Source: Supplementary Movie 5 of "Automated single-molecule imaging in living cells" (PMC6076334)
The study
The authors build an automated total internal reflection fluorescence (TIRF) microscope that finds cells, focuses, records and tracks single molecules. They use it to study the epidermal growth factor receptor (EGFR), a membrane receptor, in living CHO-K1 cells with and without its ligand EGF or an inhibitor.

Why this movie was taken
It is the example of two-colour recording. The cells stably co-express EGFR-GFP (green) and Grb2-HaloTag labelled with the dye tetramethylrhodamine, TMR (magenta); Grb2 is an adaptor protein in EGFR signalling. Two cameras record the channels simultaneously and the images are aligned and merged in one panel; overlapping green and magenta look white. The view is the basal cell surface, next to the coverslip. The paper says magenta spots outside the cell are free TMR on the coverslip. Imaging is described at 33 ms per frame, but no clock is printed and the playback interval is not stated. Whether this cell had received EGF is not stated. Scale bar 5 µm.

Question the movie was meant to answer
Can single molecules of both proteins be seen at once in a living cell, and where are they and how do they behave over time?

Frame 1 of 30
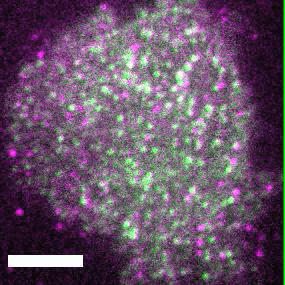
This is the underside of a living CHO-K1 cell, where EGFR-GFP sits in the plasma membrane and Grb2-HaloTag-TMR is exchanged with the cytoplasm just above it. EGFR diffuses in the membrane as monomers and small assemblies. From other work, EGF promotes dimerization and tyrosine phosphorylation of its tail; Grb2 docks there through its SH2 domain and, through its SH3 domains, brings SOS to activate Ras. Grb2 free in the cytosol moves too fast to form a spot in a 33 ms exposure, so it should add only haze, whereas Grb2 held at the membrane should appear as a spot. The recording asks whether both proteins can be followed together.

At this moment EGFR is spread across the whole adherent surface as many separate spots of unequal brightness; the brightest are probably several receptors together or in a shared structure. Grb2 shows fewer distinct spots over a diffuse signal, which fits a mostly mobile pool with some molecules held at the membrane. The two channels are displaced by about 0.13 µm in one constant direction, so a Grb2 signal just to one side of a receptor may really lie on it. Allowing for that, about 60% of the clear Grb2-channel spots fall on EGFR, against about 5% expected by chance. That suggests Grb2 held at receptors, unless GFP light leaks into the TMR camera. One frame cannot separate these or show EGF stimulation. TMR-only spots beyond the cell edge are free dye on the glass, so some beneath the cell may be too.

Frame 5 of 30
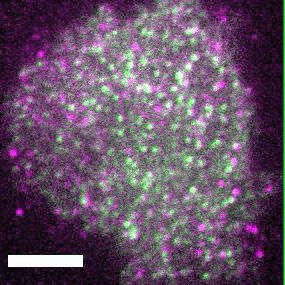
EGFR behaves as a mostly confined population over these few frames. Receptor spots, including bright assemblies near the lower margin and isolated spots mid-cell, typically shift by less than 0.1 µm, while some dimmer ones flicker. If the frames are consecutive 33 ms exposures (about 0.13 s in all), free diffusion at the 0.11 µm²/s measured for EGFR-GFP in resting CHO cells [PMC6650801] would carry a receptor about 0.2 µm, so staying put already points to restraint. Larger complexes or clathrin-coated pits could hold the brightest ones.

Grb2 signal is more mixed. Several spots persist throughout, and a bright one on the right flank coincides with an EGFR spot once the constant displacement between channels is allowed for, so Grb2 may be held there. Others come or go between neighbouring frames: one lights up at the lower right cell edge by frame 3, about 1 µm from any clear receptor, and some within the cell vanish, as expected if Grb2 leaves its docking site. Yet a TMR spot on bare glass also fades after the first frame, so bleaching or desorption can mimic unbinding. Convincing recruitment would need a shared spot whose two signals travel together, and with the receptors hardly moving I cannot yet follow one.

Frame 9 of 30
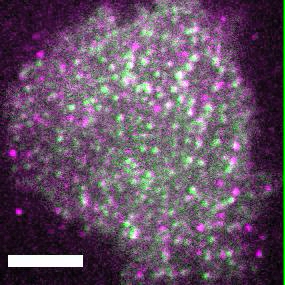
EGFR keeps largely the same arrangement over four more frames, which strengthens the case that most resolved receptors are confined: the mid-cell receptors and the bright assembly at the lower margin hold their places. A mid-cell receptor spot dims by roughly a quarter without an obvious neighbour appearing, so bleaching or blinking of one GFP in a small assembly is likelier than a long jump.

Grb2-channel signals turn over more, and one shows how misleading that can be. A bright spot in the lower lobe goes dark at frames 6 and 7 and returns at frame 8 in the same place at its former brightness. TMR blinking explains this more simply than one Grb2 leaving and another landing on exactly the same point. At the lower right cell edge, one of two adjacent TMR spots vanishes within a single frame; with hardly any EGFR there, it may be dye on the glass.

Another Grb2-channel spot appears in the upper cell at frame 6 and stays. It lies about 0.6 µm from the nearest clear EGFR spot, so it is Grb2 captured by another partner, or dye landing or blinking back on. Neither receptor binding nor EGF stimulation is established.

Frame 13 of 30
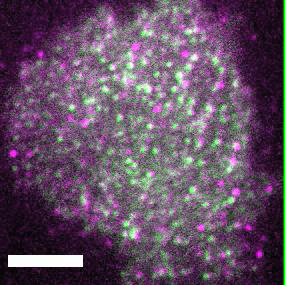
EGFR still shows little net displacement: the mid-cell receptors and the assemblies at the lower margin hold their places, consistent with confinement. One receptor spot in the left part of the cell weakens slightly at frames 11 and 12 and is back by 13, so this is flicker rather than bleaching or dispersal of a cluster.

A Grb2-channel signal left of mid-cell, below an EGFR-rich patch, has stayed lit in the same place since the first frames. That makes noise unlikely, and the molecule is probably held at the membrane, unless it is dye on the glass. It lies about 0.7 µm from the nearest clear receptor spot, far more than the displacement between channels, so it is not docked on a receptor that I can see. Another Grb2 signal touches a nearby EGFR spot in the last frame, too briefly to call recruitment.

Free dye supplies a useful control. One bright molecule on bare glass disappears between frames 11 and 12, while another appears just beyond the lower cell edge and is already fading by frame 13. Abrupt arrivals and losses therefore occur without EGFR, so a sudden Grb2-channel arrival is not by itself cytosolic capture.

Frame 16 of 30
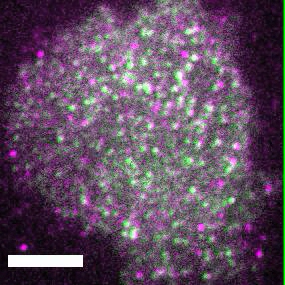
EGFR stays in place while Grb2-channel molecules turn over around it, so the two proteins are still not seen moving as stable pairs. Receptor spots across the upper cell and the assembly at the lower margin hold position, adding to the case for confinement.

At the lower right flank, a bright Grb2-channel spot that had been steady since the first frame halves in frame 15 and is gone by 16, while the nearest EGFR spot, about 0.6 µm away, remains. A second long-lived spot in the lower lobe, about half a micrometre from its EGFR neighbour, also drops sharply at 16. Such abrupt losses after about half a second fit single-dye bleaching or blinking, and also Grb2 leaving a partner, but neither spot was on a visible receptor. The Grb2 signal that touched a mid-cell EGFR spot last time is also gone, with the receptor still there: at most a brief docking, or a chance overlap. A weak new Grb2 signal builds in the upper left of the cell over frames 14 to 16, again without a clear receptor beneath it, possibly cytosolic Grb2 being captured by another partner.

On bare glass, a free dye appears at frame 15 and brightens in the next, probably landing partway through an exposure. Arrival alone therefore still cannot identify recruitment.

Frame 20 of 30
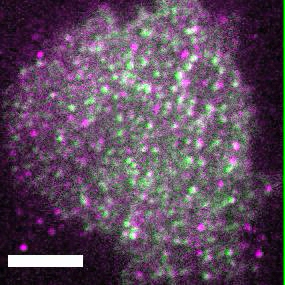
Grb2-channel molecules keep arriving and leaving while EGFR holds its arrangement, so the visible Grb2 turnover is still largely uncoupled from any change in the receptors. In the left part of the cell a Grb2 spot appears abruptly at frame 19 and is still in place one frame later, about 0.7 µm from the nearest clear EGFR. Cytosolic Grb2 may have been captured by another membrane partner or by a receptor too dim to see, but dye landing under the cell would look the same: two TMR spots also appear on bare glass just outside the lower left edge. A better candidate for recruitment brightens at frame 20 nearby, directly over an EGFR spot whose own brightness does not change, once the displacement between channels is allowed for.

Losses are equally sudden. A bright spot at the left margin lasts through frame 19 and is almost gone in the next, fitting single-dye bleaching or release.

The steadiest candidate pair is on the right flank, where a bright Grb2 spot has stayed on one receptor spot since the first frame. Its apparent offset is just the constant displacement between channels, so the two coincide. With neither partner travelling, shared motion cannot be tested. The equally persistent Grb2 signal left of mid-cell is too far from any visible receptor to be its partner.

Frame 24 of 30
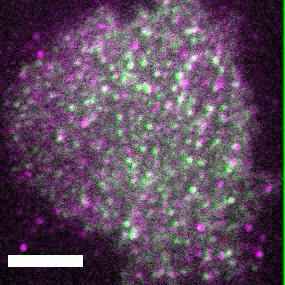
Grb2-channel signals switch on and off at fixed places on the basal membrane while EGFR around them stays put. The spot that arrived in the left part of the cell at frame 19 is largely gone by frame 21, so it lasted about two frames, roughly 70 ms if these are consecutive exposures. Another left of mid-cell, lit since the first frames, dims sharply at 23; the nearest clear receptor, about 0.7 µm away, is unchanged. In EGF-stimulated A431 cells, rebinding slows the effective release of an SH2 domain from clustered EGFR to about one per second [PMC4841779], so a two-frame visit is short even for Grb2.

In the lower lobe, the Grb2-channel spot lost at frame 16 returns at 22, in the same place and at the same brightness. It lies about half a micrometre from its EGFR neighbour, too far for docking on it. A return to the same point suggests a TMR coming back from a dark state, though a new Grb2 reaching the same anchor is possible. Another spot at the right cell edge goes dark at 21 and is back at 24.

The stronger recruitment candidate is in the left part of the cell, where Grb2 signal rises at 23 and 24 directly over a steady EGFR spot. Two bright TMR spots on bare glass last throughout while a weaker one fades, so neither persistence nor loss alone separates bound Grb2 from free dye.

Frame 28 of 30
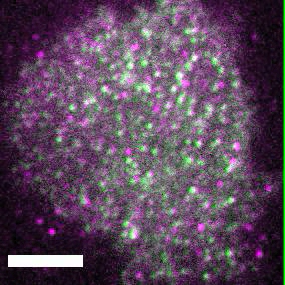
Grb2-channel signals continue to come and go at fixed sites while EGFR stays put. Over a receptor spot in the left part of the cell, the Grb2 signal that rose at 23 stays high through 26 and falls back at 27 with EGFR unchanged. With about 0.13 s of added signal on a receptor, this is the clearest visit of Grb2 to EGFR so far, ended by release or by TMR bleaching. The lower-lobe molecule, which is not on a receptor, weakens at 27 and is only faint at 28.

Left of mid-cell, a Grb2-channel signal recovers at frame 25 and stays through 28. It is a return to the site that dimmed at 23, well over half a micrometre from the closest clear EGFR spot, so it is probably a blinking dye or a partner other than visible EGFR. A second receptor-free signal in the lower mid-cell, weakly lit before, becomes clearly brighter at 25 and stays so.

Bare glass again shows the same behaviour without any receptor: one bright dye disappears after frame 26, while another appears at 26 and is at full brightness by 27. These switches therefore still cannot measure Grb2 binding or reveal whether EGF is present.

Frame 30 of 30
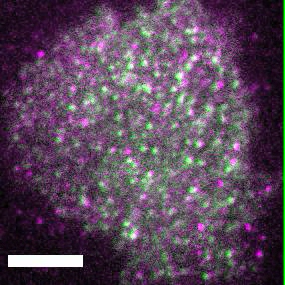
Grb2-channel signals keep switching at the basal membrane to the end, while EGFR holds its arrangement. In the upper-middle part of the cell, a Grb2 signal about half a micrometre from an EGFR spot drops at frame 30, leaving the receptor: release from that site, or TMR bleaching or blinking. The receptor-free signal left of mid-cell fades over 29 and 30 without vanishing cleanly; because that site has been lit for most of the movie, its last bright spell is not a binding time. Just below it, another persistent Grb2 signal strengthens, also without clear EGFR, so some Grb2 may be held by other partners. A bright dye on bare glass vanishes between 29 and 30 while a neighbouring one stays, so disappearance still does not identify unbinding.

Over roughly one second, both proteins are visible at once. EGFR is a largely confined population: about 70% of the receptor spots of frame 1 still have a spot within 0.13 µm. Grb2 signal is steady at most receptor sites and switches more often away from them. The right-flank pair coincides and persists throughout, but without shared travel, and with possible GFP leak into the TMR camera, direct binding remains unproven, as does EGF stimulation.

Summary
EGFR is a membrane receptor. When it is phosphorylated, it can hold Grb2, an adaptor that otherwise diffuses through the cytosol too fast to form a spot. Grb2 should therefore become visible as a spot when something holds it at the basal membrane. If the 30 frames are consecutive 33 ms exposures, the movie covers about one second. EGFR kept nearly the same arrangement throughout: about 70% of its spots in frame 1 still had a spot within 0.13 µm at frame 30 (about 5% by chance), and the typical tracked receptor moved about 0.06 µm. Total EGFR-GFP signal fell by about 15%, probably by bleaching.

Grb2-channel spots follow the EGFR pattern closely once a constant 0.13 µm displacement between the cameras is allowed for: about two thirds of the lasting Grb2 spots then lie on EGFR, against about 5% by chance. Signal at these shared sites is mostly steady. Away from receptors it switches more often, and several spots go dark and return at the same place (lower lobe, dark at frames 6–7 and, at a second site, 16–21), which suggests TMR blinking. Free dye on bare glass also arrives and vanishes within a frame.

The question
The movie answers it largely. Distinct EGFR and Grb2-channel spots are visible together in every frame, so simultaneous imaging is clear. Sudden losses (frames 19–20 and 29–30) fit single TMR dyes, but bright EGFR spots may hold several receptors. EGFR is spread across the basal membrane and mostly stays put. Grb2 sits mainly at the same places, with a minority elsewhere. Brief rises over a steady receptor (frames 23–26, left part of the cell) look like recruitment. Direct binding is still not proven, because no pair travelled together and GFP light leaking into the TMR camera would also reproduce the EGFR pattern. Leak alone does not explain everything: the right-flank Grb2 spot is about twice as bright relative to its receptor as is typical, and Grb2 signals change in steps while EGFR does not. The movie does not state whether EGF was given.

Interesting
1. EGFR spots barely moved, whereas free diffusion at the rate measured in resting CHO cells (0.11 µm²/s, PMC6650801) would carry a receptor about 0.6 µm in one second. In the study's own comparison (Supplementary Movie 2), the cell without EGF lost almost all of its receptor arrangement by the end of its clip, while the EGF-treated one kept part. This cell resembles the treated one more, but one cell of each, imaged differently, is no proof. Clathrin-coated structures, the cortex or larger complexes might hold the receptors. I am fairly sure of the low mobility, not its cause. Test: track receptors with and without EGF or inhibitor, co-label clathrin, and disrupt actin.

2. Some Grb2-channel spots lie half a micrometre or more from any clear EGFR, including long-lived ones left of mid-cell, in the lower lobe and on the lower right flank until frame 15. Shc, adhesion proteins or non-fluorescent EGFR-GFP could hold Grb2 there. Confidence is low, since stuck, blinking dye would look the same. Test: compare an SH2-dead Grb2 and HaloTag alone, and label candidate partners.

3. Grb2 signal at receptor sites is steadier than elsewhere: large jumps occur at about 5% of shared sites but 25% of receptor-free ones. Clustered receptors might retain or rapidly recapture Grb2, as rebinding prolongs SH2 dwell at EGFR in A431 cells (PMC4841779). Confidence is low to moderate, because GFP leak would also add steady signal. Test: image EGFR-GFP cells without TMR, check registration with beads, block EGFR kinase, and compare dwell times with receptor number per spot.

